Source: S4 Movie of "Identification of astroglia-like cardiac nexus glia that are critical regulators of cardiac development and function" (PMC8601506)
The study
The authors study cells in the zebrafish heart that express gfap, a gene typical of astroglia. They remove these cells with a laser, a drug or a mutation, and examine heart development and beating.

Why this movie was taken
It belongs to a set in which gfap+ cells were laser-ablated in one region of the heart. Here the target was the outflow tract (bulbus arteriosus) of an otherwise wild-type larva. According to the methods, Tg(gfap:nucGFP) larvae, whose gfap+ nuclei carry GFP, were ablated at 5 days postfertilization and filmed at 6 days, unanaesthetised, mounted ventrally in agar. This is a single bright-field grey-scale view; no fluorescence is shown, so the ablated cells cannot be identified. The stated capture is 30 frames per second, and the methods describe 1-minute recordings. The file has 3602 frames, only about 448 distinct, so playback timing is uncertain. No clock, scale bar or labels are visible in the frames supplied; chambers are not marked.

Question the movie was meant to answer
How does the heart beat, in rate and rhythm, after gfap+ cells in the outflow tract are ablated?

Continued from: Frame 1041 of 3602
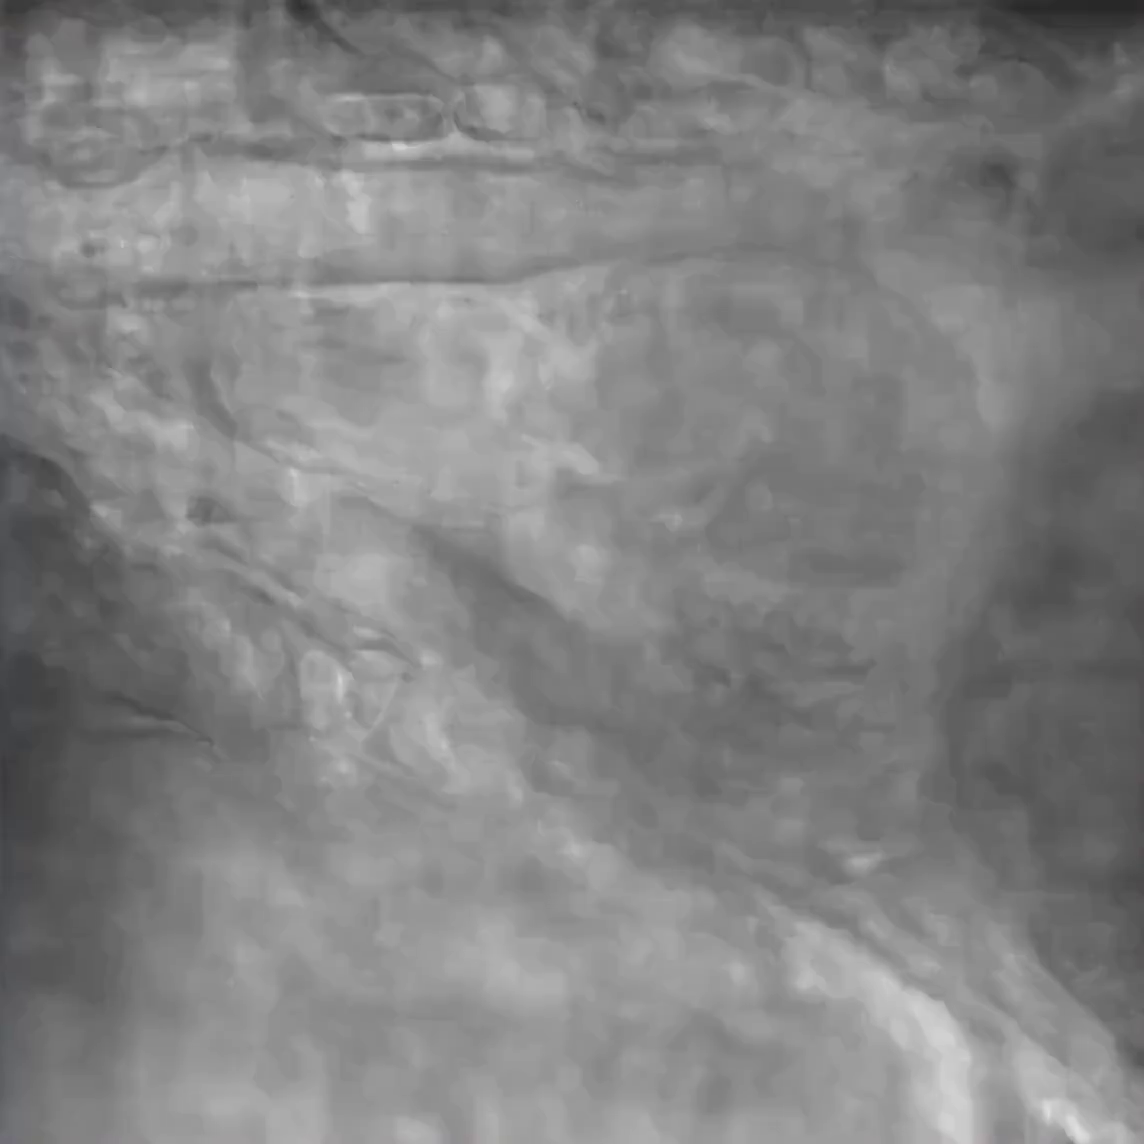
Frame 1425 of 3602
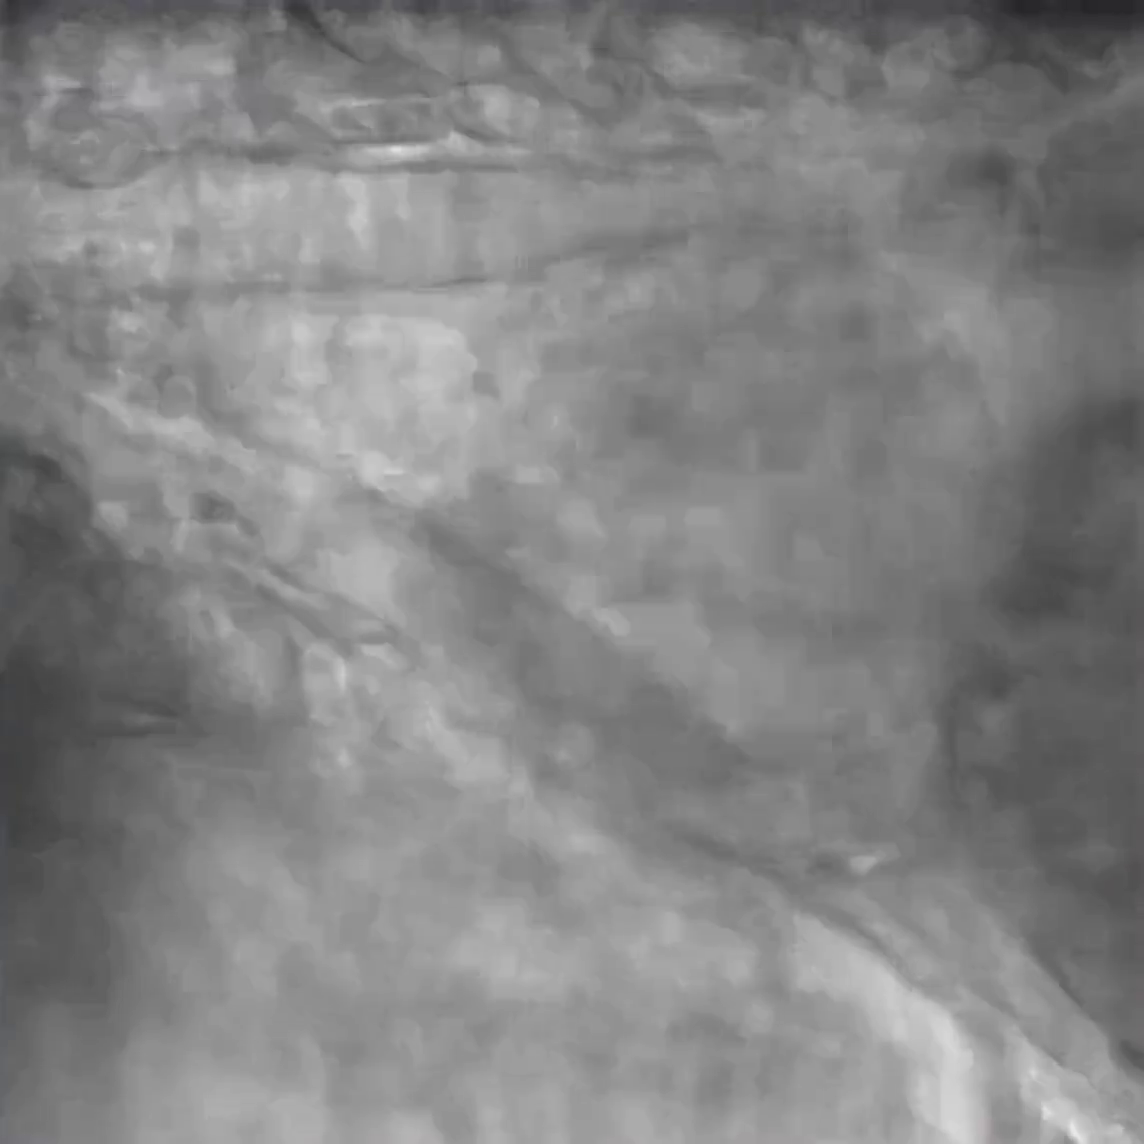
The heart beats about nineteen times over these six seconds, close to 2.97 beats per second if the file plays in real time, and ends in filling. In each beat all three compartments change together. At first the ventricle's outer wall lies out near the pericardium while the probable bulbus is already distended and the atrium dark, which again fits early ejection. The wall then draws in behind its widest pale gap, with the bulbus still long and the atrium at its darkest, as expected near the end of ejection. The ventricle then broadens, the bulbus recoils to a compact, squared-off shape, and the atrial region pales quickly, consistent with atrial blood having entered the ventricle. That is the state at the present moment.

The timing of successive beats stays locked to one steady period through this stretch, with no step that would mark a pause or an extra beat. A day after ablation, both the coordination between the chambers and the regularity of the beat look intact here.

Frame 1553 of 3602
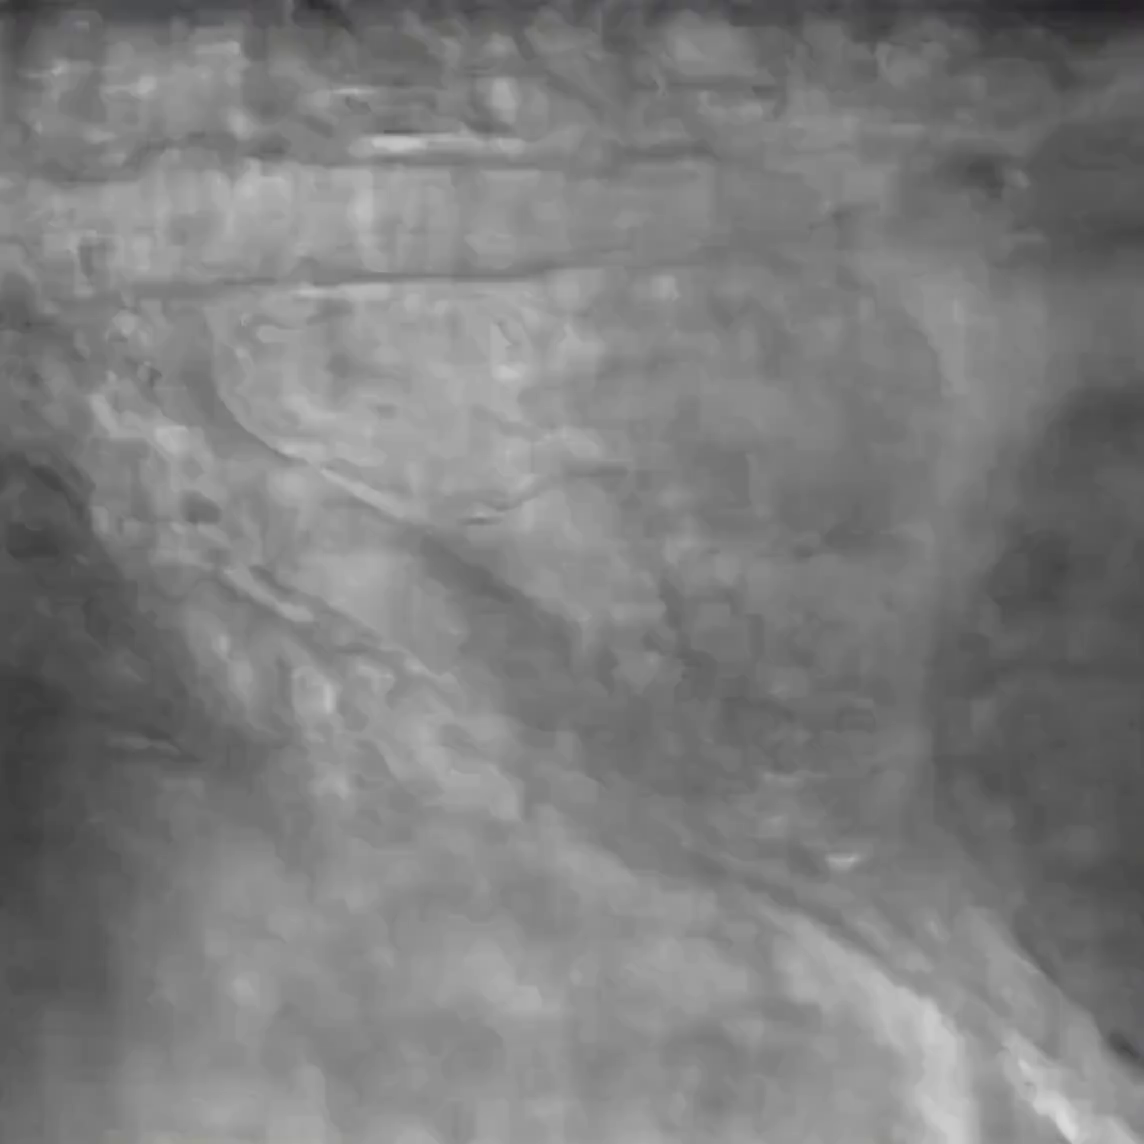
The heart moves from filling into ejection, having beaten about six times in these two seconds. At first the ventricle is broad, the probable bulbus compact and the yolk-side atrial tissue pale. Then the bulbus distends into a smooth-walled sac, the ventricle's outer wall draws in behind a widening pale gap, and the atrium darkens as it probably refills with blood. The heart is again in that ejection state now, with the bulbus large and the atrium mottled, but filled ventricles recur between the emptied ones.

This is therefore a run of separate beats, not one prolonged contraction. The beat period is close to a third of a second, nearly three beats per second if the file lasts a minute, the same as in the preceding stretch. One repeated image falls in this stretch, and the contraction after it comes at the expected time. No slowing or sustained contraction is seen, and the chambers' coordinated pattern recurs with each beat.

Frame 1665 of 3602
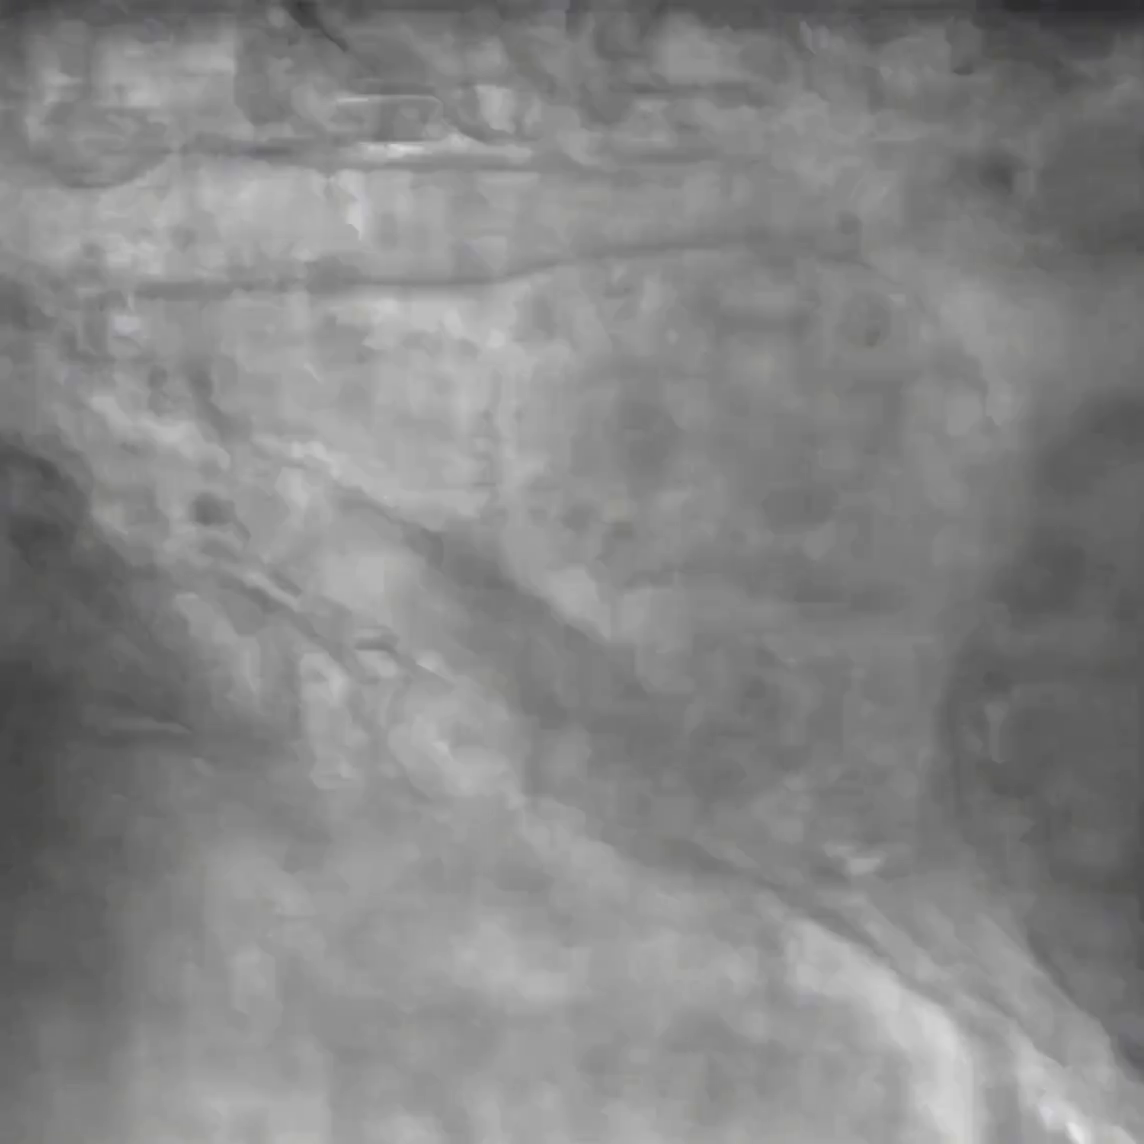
The heart passes through five or six beats and is now filling again. The probable bulbus starts distended and recoils to a straight-edged compact form. It then swells again while the ventricle's arched outer wall is still out near the pericardium, which repeats the early-ejection lag noted before. It remains stretched as that wall draws in, then recoils. Now the bulbus is compact beside a broad ventricle with a clearer pale border toward the yolk. Filled views recur in this stretch with emptied ventricles between them, so they come from different beats rather than one long diastole.

The beat period is still close to a third of a second, as estimated in the last note, and it fits this stretch with no missed or early contraction. Views taken less than half a beat apart catch very different shapes, so an abrupt change between two of them does not mean the rhythm changed. Coordinated filling and ejection continue steadily a day after ablation.

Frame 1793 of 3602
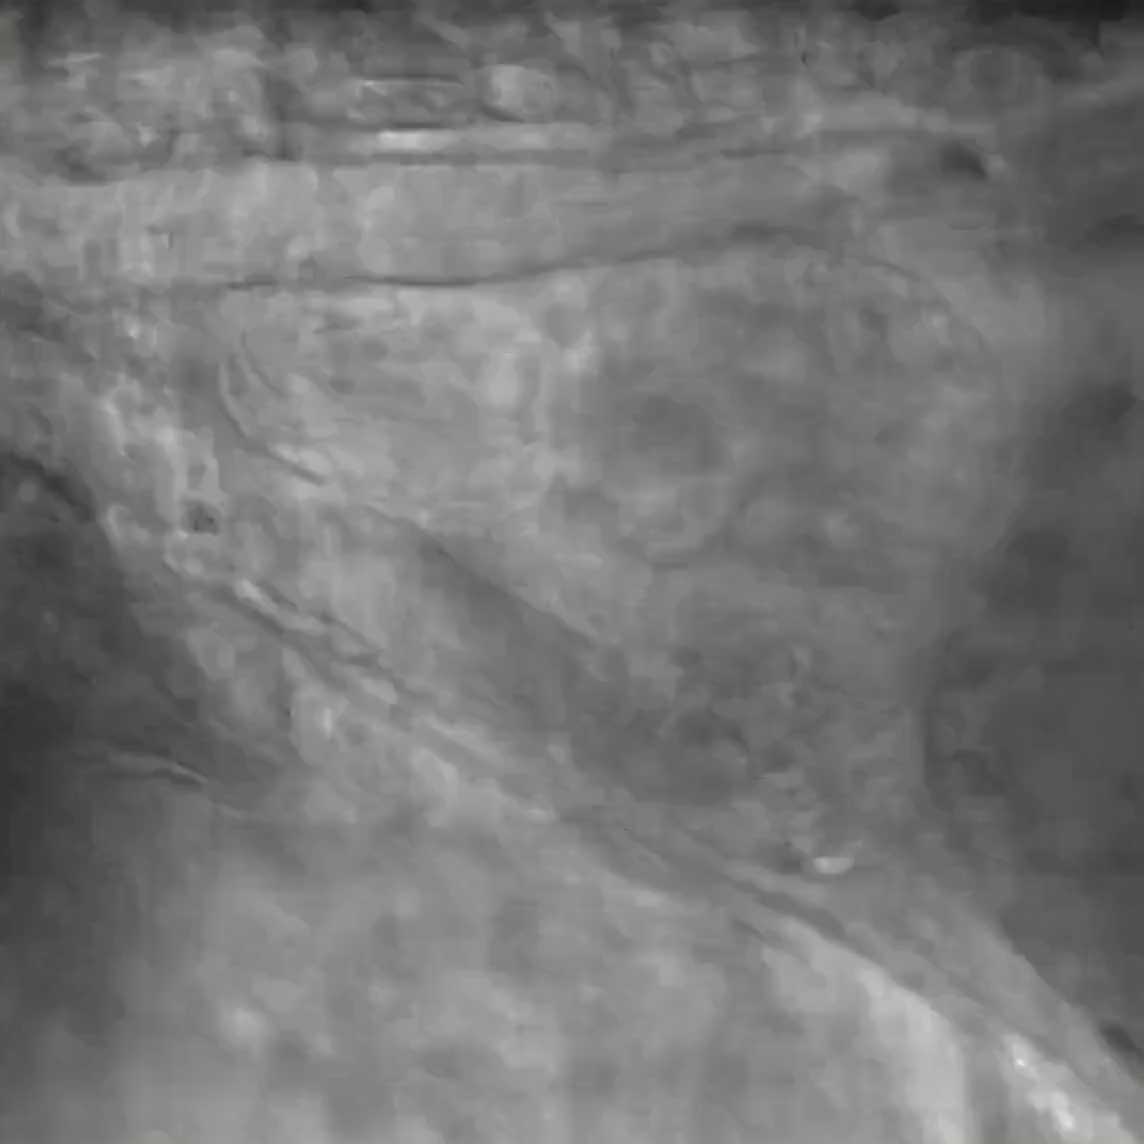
The heart ejects and refills about six times, and is now probably early in another ejection. The ventricle begins full, draws its outer wall in, returns to almost the same arched filled shape, then empties again behind a wide pale gap, and this cycle repeats. The probable bulbus is compact with a crisp rim as the ventricle refills. Now the bulbus has lengthened into a sac with a curved far end while the ventricular wall is still near the pericardium and the atrial tissue looks darker and more mottled, which repeats the early-ejection lag.

The bulbus-ventricle junction also sits nearer the ventricle in ejection than in filling. The shortening myocardium probably pulls the outflow base toward itself, stretching the elastic bulbus lengthwise as blood distends it.

The beats fit one rate of about 2.9 to 3 per second through this stretch, with one repeated image and no pause. Chamber coordination and rhythm both persist.

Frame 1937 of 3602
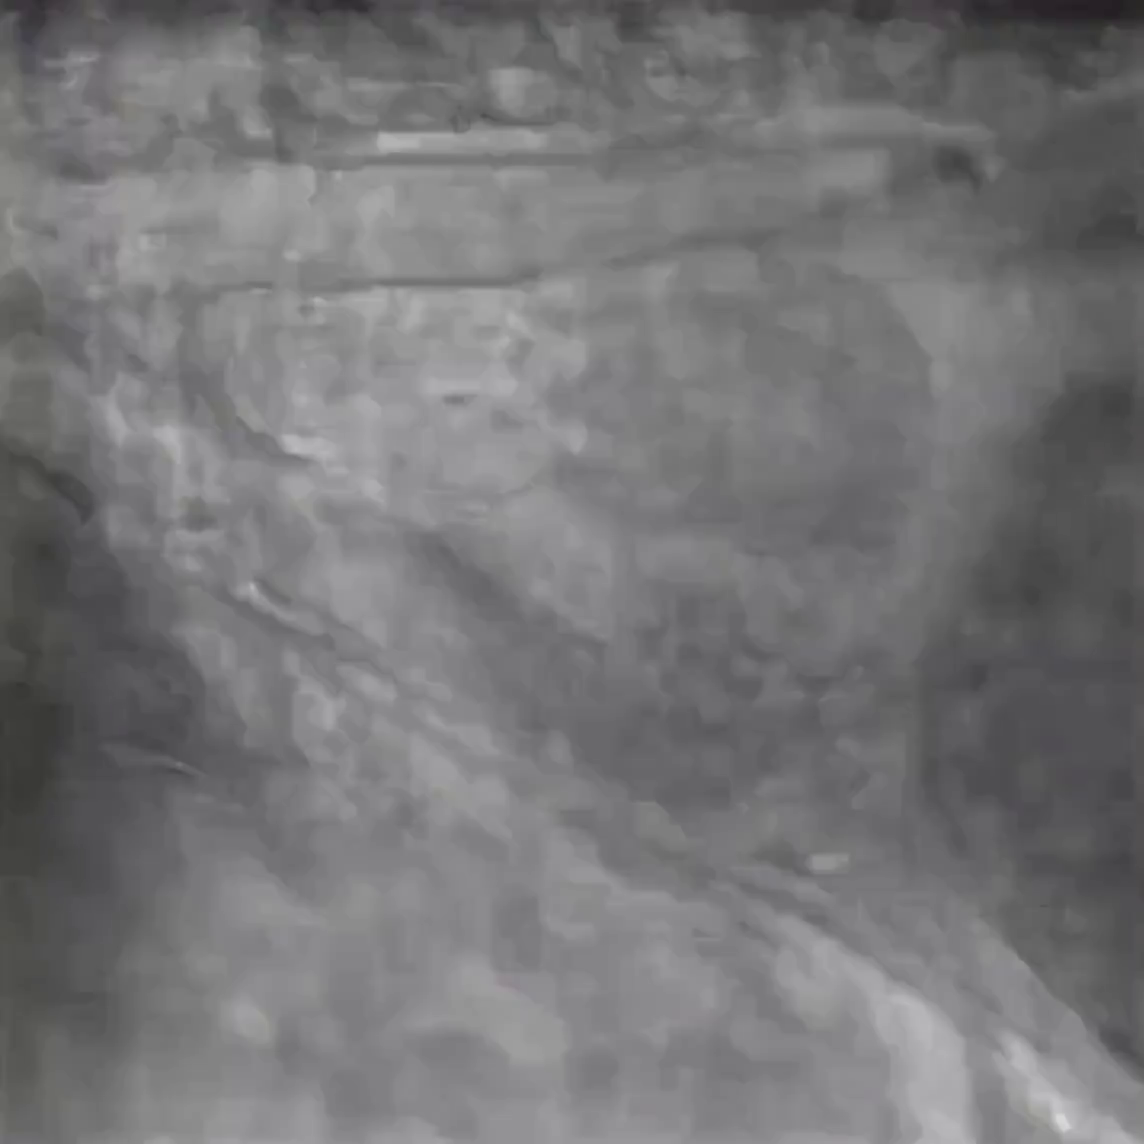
The heart refills after the early ejection of the last note, beats about seven times in all, and ends in ejection while the larva itself keeps moving. The probable bulbus recoils to a compact wedge, and the ventricle shows a clear border toward the yolk, as in earlier filling views. The bulbus then broadens again as the ventricle's outer wall draws in behind a pale gap, with the yolk-side atrial tissue dark and mottled. Filled ventricles recur between the emptied ones, so no contraction is prolonged; the rate stays near three beats per second.

The body wall and the folds beside the yolk also shift and return several times in these two to three seconds. This larva is unanaesthetised, and such repeated displacement is more like rhythmic jaw, gill or fin movement than a single twitch or a focus change, though the source lies outside the view. Some wall displacement is therefore not cardiac. The displacement comes at all phases of the beat, and the contractions continue on schedule through it, so movement does not visibly alter beat timing here.

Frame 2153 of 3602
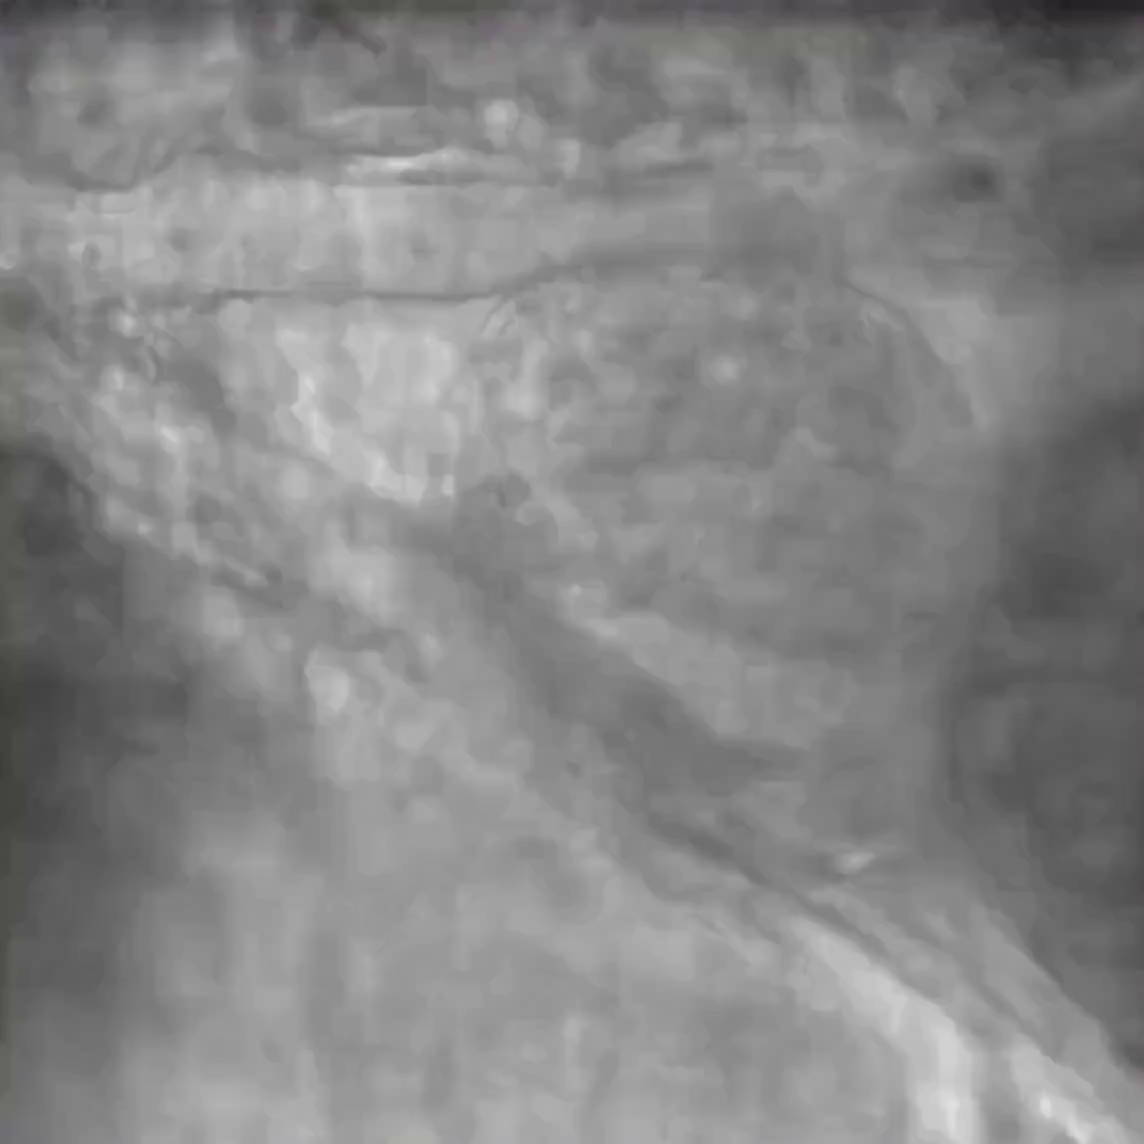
The heart runs through ten or eleven beats and is now near the end of filling. The ventricle's outer wall moves out as the probable bulbus recoils to a wedge. It then draws in behind a pale gap while the bulbus swells and the atrium turns dark and mottled, and finally returns to a broad arch with a clear border toward the yolk.

The beats fall on one steady period, about 2.98 per second if the file plays in real time, with no missing or early contraction. At one point the bulbus is rounded while the ventricular wall is already out. That is most likely early ejection, because in this heart the bulbus swells before the outer wall draws in and recoils as the ventricle refills.

In the current view the folds beside the yolk blur and shift again, while ventricular texture sharpens. Such shifts recur here every few views, so the larva is probably still making small repeated movements. They can change the plane seen, but the filled shape also appears with the folds in place, so the filling itself is cardiac.

